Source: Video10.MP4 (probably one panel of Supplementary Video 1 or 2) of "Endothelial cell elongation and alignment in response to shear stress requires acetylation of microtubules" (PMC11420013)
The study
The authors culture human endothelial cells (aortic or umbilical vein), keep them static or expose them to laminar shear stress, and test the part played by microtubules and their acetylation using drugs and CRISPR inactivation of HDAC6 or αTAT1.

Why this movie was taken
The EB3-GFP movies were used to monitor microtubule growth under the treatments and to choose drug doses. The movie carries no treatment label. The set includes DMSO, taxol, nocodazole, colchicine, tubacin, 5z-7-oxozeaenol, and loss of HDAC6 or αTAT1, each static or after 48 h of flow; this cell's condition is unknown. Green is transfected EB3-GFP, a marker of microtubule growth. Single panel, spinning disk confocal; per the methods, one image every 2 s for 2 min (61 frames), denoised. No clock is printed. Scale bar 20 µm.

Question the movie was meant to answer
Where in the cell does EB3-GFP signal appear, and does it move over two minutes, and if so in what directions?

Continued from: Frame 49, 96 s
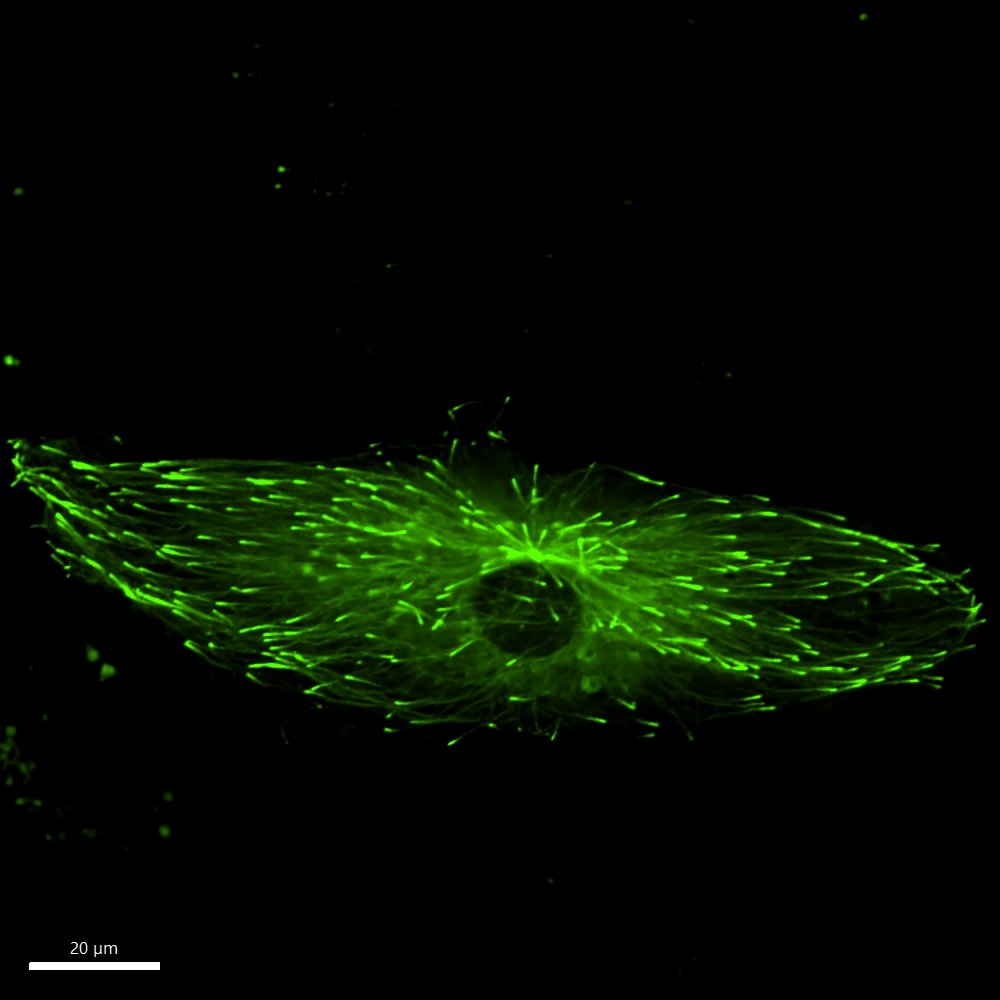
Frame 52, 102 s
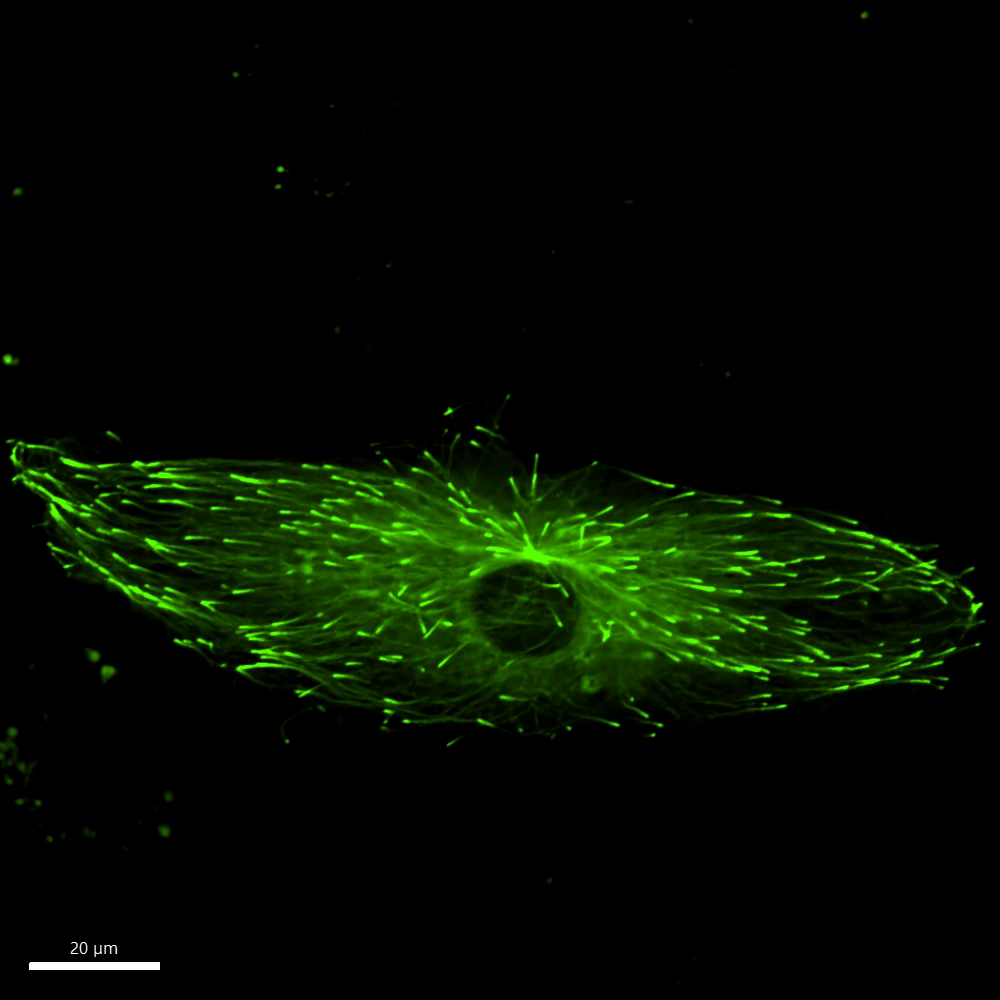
The microtubules keep growing outward, and the isolated filament at the margin below the nucleus has begun another cycle of EB3 binding. At about 98 s its tip signal is lost, and the last part of the shaft cannot be seen; a distinct EB3-GFP spot then returns within 2–4 s, about 0.3 µm short of the earlier tip and with less than 0.5 µm of advance. A paused end adding GTP-tubulin intermittently fits this, but a brief shrinkage of well under a micrometre followed by rescue would also fit, and so would refocusing. In myoblasts, ends captured at the cortex show such short alternating phases of growth and shrinkage (PMC1971230).

In the small protrusion, the outermost end thins almost in place and a comet on the far arm creeps less than 1 µm, so slowing persists at the outer arc. The deflected comet crossing the base, however, runs about 2.4 µm (0.4 µm/s), as fast as in the arms.

Along the margin below the nucleus, one comet advances about 2 µm, its neighbour hardly moves and a third disappears, through arrest, catastrophe or defocus. Flank comets still cover roughly 2 µm (0.3–0.4 µm/s), and at the pointed cell end EB3-GFP now outlines a curve, suggesting that arriving ends turn along the cortex.

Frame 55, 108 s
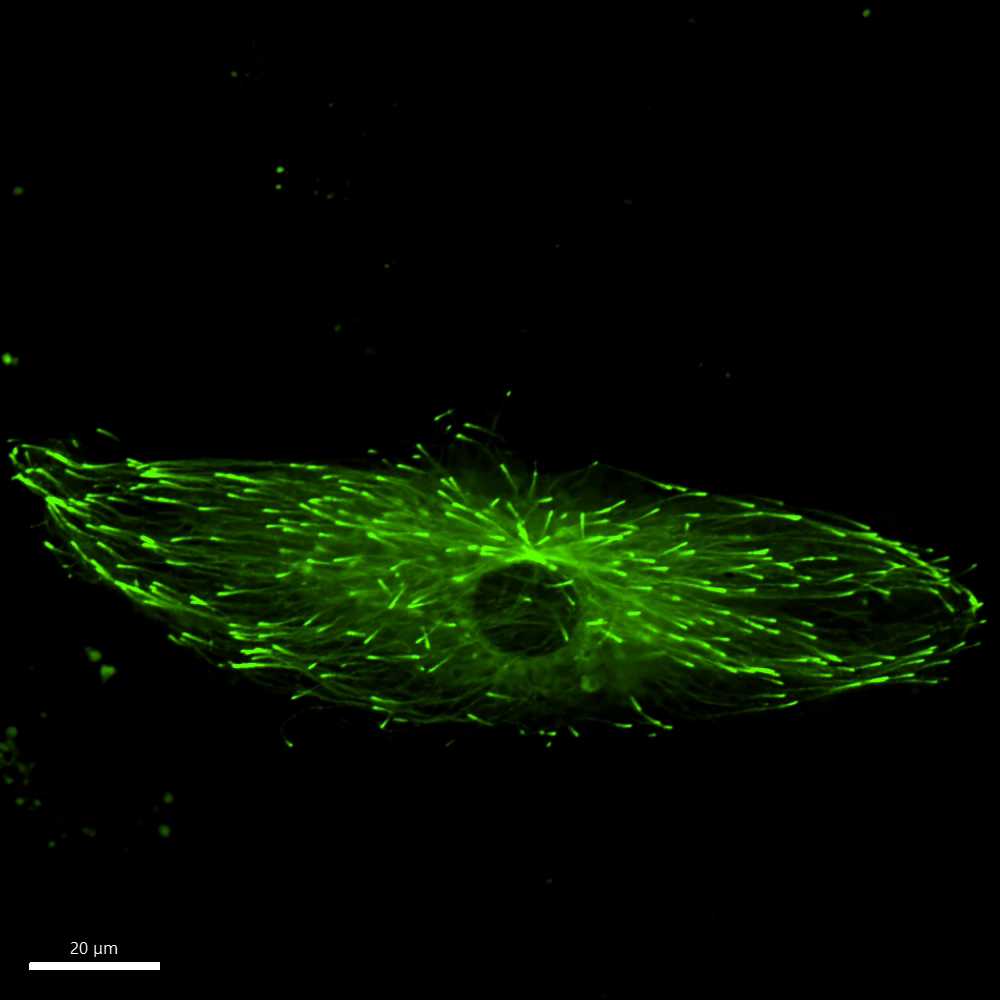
The microtubules keep growing outward, and the isolated filament at the margin below the nucleus is extending again. Its EB3-GFP spot lengthens into a short comet by 106–108 s and advances about 0.4–0.6 µm, so the signal regained at 102 s was probably renewed tubulin addition rather than refocusing alone. Nearby on the same margin, another streak dims in place without clear retraction, suggesting a pause, although defocus is possible. Ends that meet this edge evidently switch states independently.

In the small protrusion, a comet that had been creeping now runs about 2 µm around the bend, while the end pointing straight outward gains only about 0.5 µm. The bend thus slows growth intermittently instead of closing the route.

Above the focus, one comet advances about 2.5–3 µm while its bright neighbour fades, through arrest, catastrophe or defocus. Flank comets on both sides still cover roughly 2–2.5 µm toward opposite cell ends (0.3–0.4 µm/s), with no visible loss of comet density.

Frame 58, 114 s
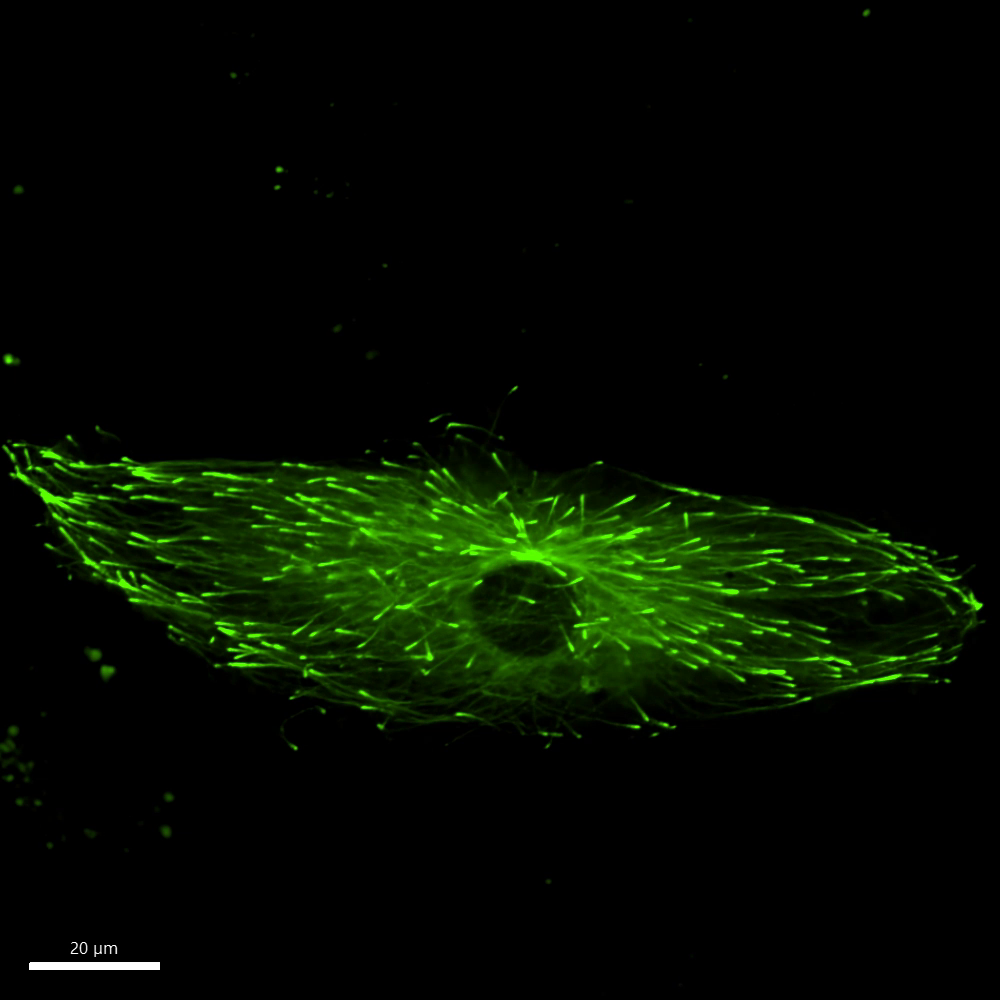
The microtubules keep growing outward, and at the margin below the nucleus the isolated filament sustains the extension that resumed by 108 s. Its EB3-GFP comet advances another 0.7–0.9 µm (about 0.1–0.15 µm/s), so this end is adding tubulin slowly and is not merely refocusing. Near where its curved shaft leaves the main array, a second EB3-GFP spot brightens but hardly moves; it is probably another end slowed at the edge.

In the small protrusion, growth also recovers. The end pointing straight outward gains about 1.3 µm, more than before, while a comet behind it sweeps about 2–2.5 µm around the bend. Slowing there thus remains reversible.

Beside the nucleus, two comets converge into a V. Their tips probably overlap at different heights, although an encounter could deflect one.

A thick streak now extends from the focus toward the nearest edge, consistent with another cohort leaving, and flank comets still cover about 2–2.5 µm toward opposite cell ends.

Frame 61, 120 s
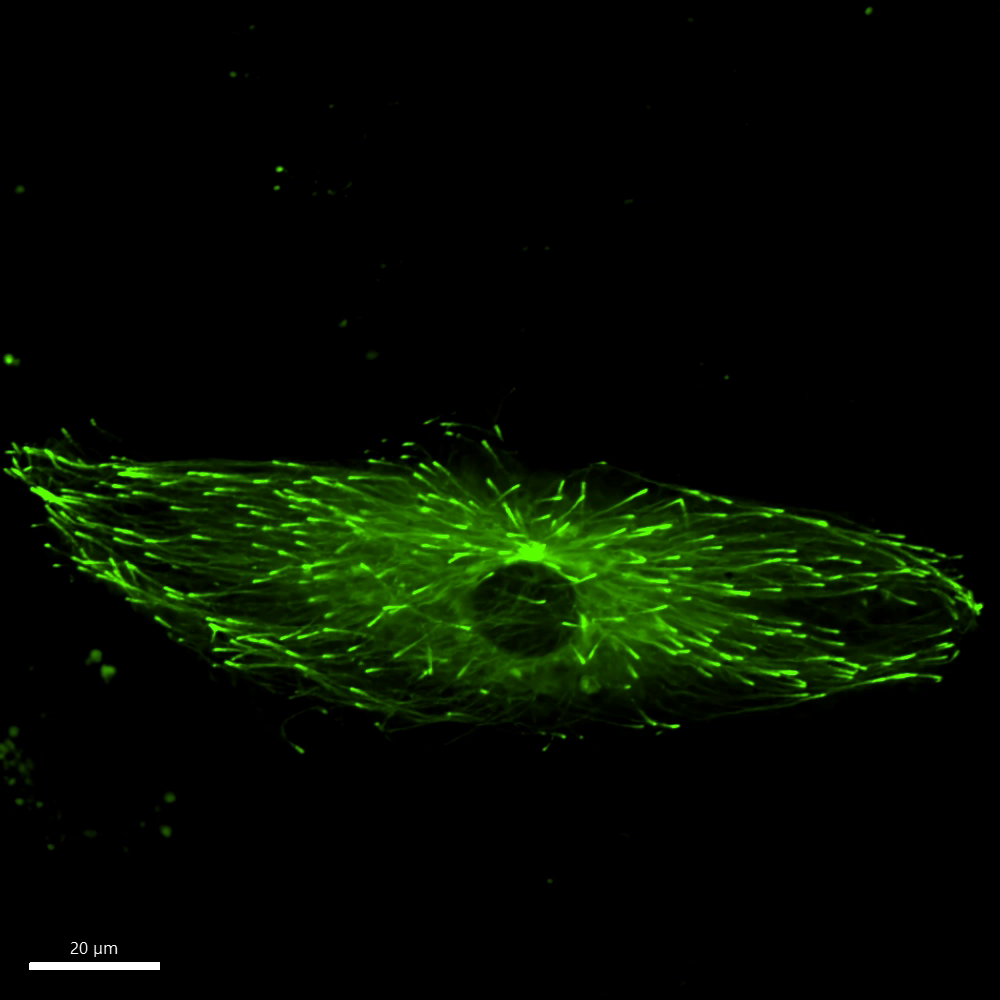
The microtubules are still growing outward as the recording ends, and the isolated filament at the margin below the nucleus keeps extending. Its EB3-GFP tip advances about 0.9 µm in 6 s (0.15 µm/s), about the speed it had at the start of the movie, while the second spot beside its shaft hardly moves and weakens.

In the small protrusion, the end pointing straight outward loses nearly all its EB3-GFP, but its faint filament keeps its position to within about 0.3 µm. It had grown about 2 µm past the outer limit of the arc before this. A pause fits better than catastrophe, though defocus is possible. Another comet advances about 2.5 µm toward the same bend, so supply continues. Over the nuclear shadow, one comet covers about 2 µm, and flank comets still move about 2–2.5 µm toward opposite cell ends.

Over two minutes, then, a radial array keeps growing from the centre, with direction and speed modified mainly at the margin and around the nucleus. In this cell, labelled static and tubacin-treated in the study's compilation, HDAC6 inhibition has therefore not arrested plus ends or emptied the array; EB3 does not show the acetylation itself.

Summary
This endothelial cell maintains a radial microtubule array, with plus ends growing outward from a focus beside the nucleus, probably the centrosome. EB3-GFP binds the young lattice behind growing tips, so each comet marks tubulin addition. About 500 comets are present from 0 s to 120 s with little loss, and about 94% of those that move head away from the focus. In the arms they advance at about 0.25–0.4 µm/s (median near 0.28 including slow ends) toward opposite cell ends. The focus supplies new ends throughout, though single nucleation events are not resolved.

Growth changes mainly at the margin: within 1.5 µm of the edge about 40% of ends move slower than 0.1 µm/s, against about 20% deeper in. Some ends turn along the edge (50, 76 s) while others fade or stall. An isolated filament below the nucleus slows over 0–18 s, loses most EB3-GFP by 22 s, regrows by 82 s, weakens at 90 s and extends again at 102–120 s. Pausing fits better than a full catastrophe. The cortex probably slows or steers these ends, but it is not labelled.

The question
The movie answers this clearly for the array as a whole. EB3-GFP concentrates at the focus, in comets throughout the cytoplasm, and along the margins and tapered ends; weaker signal lies along filaments, and the nuclear region is dim. The comets move. They diverge from the focus toward both cell ends and the nearer margins (0–120 s). The exceptions are local: ends turn along the edge, bend or cut across the small protrusion (64–114 s), grow straight across an arm (56–64 s), skirt the nuclear rim (2–60 s), or cross the nuclear shadow sideways (two comets, 56–116 s). Heights over the nucleus are unknown, and defocus could explain some fading tips.

The frames carry no label, but the study's compilation shows this same cell as static with tubacin, an HDAC6 inhibitor. In the static control field, moving comets were faster (median about 0.36 against 0.29 µm/s) and somewhat shorter. With one field each this cannot be called a drug effect, and acetylation is not imaged.

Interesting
1. The isolated filament alternates between slow growth and pause without a large retraction (18–120 s); a loss of about 0.3 µm near 98 s cannot be excluded. In myoblasts, ends captured at the cortex alternate short growth and shrinkage (PMC1971230), and CLASP suppresses catastrophes at barriers in vitro (PMC6035287), so this end may be protected. I am fairly sure of the regrowth, less so of protection. Imaging tubulin with EB3 in z-stacks, with and without CLASP depletion, would test this.

2. In the small protrusion, successive ends follow one outer arc and slow there (12–106 s), yet one grows straight outward and, after stalling at the same limit (82–90 s), passes it by about 2 µm (94–116 s), while another cuts across the base at 0.3–0.4 µm/s (90–114 s). Cortical actin or older microtubules could guide the arc; its boundary is not fixed. Labelling actin and tubulin, then mildly disrupting actin or cutting the older microtubules with a laser, would separate these.

3. Thick comets sometimes leave the focus together (30, 90 s), but new ends appear near it at a fairly even rate, no more variable than chance. Bursts are therefore not supported, though the bright core hides the first micrometres. Faster imaging with a γ-tubulin marker would settle it.

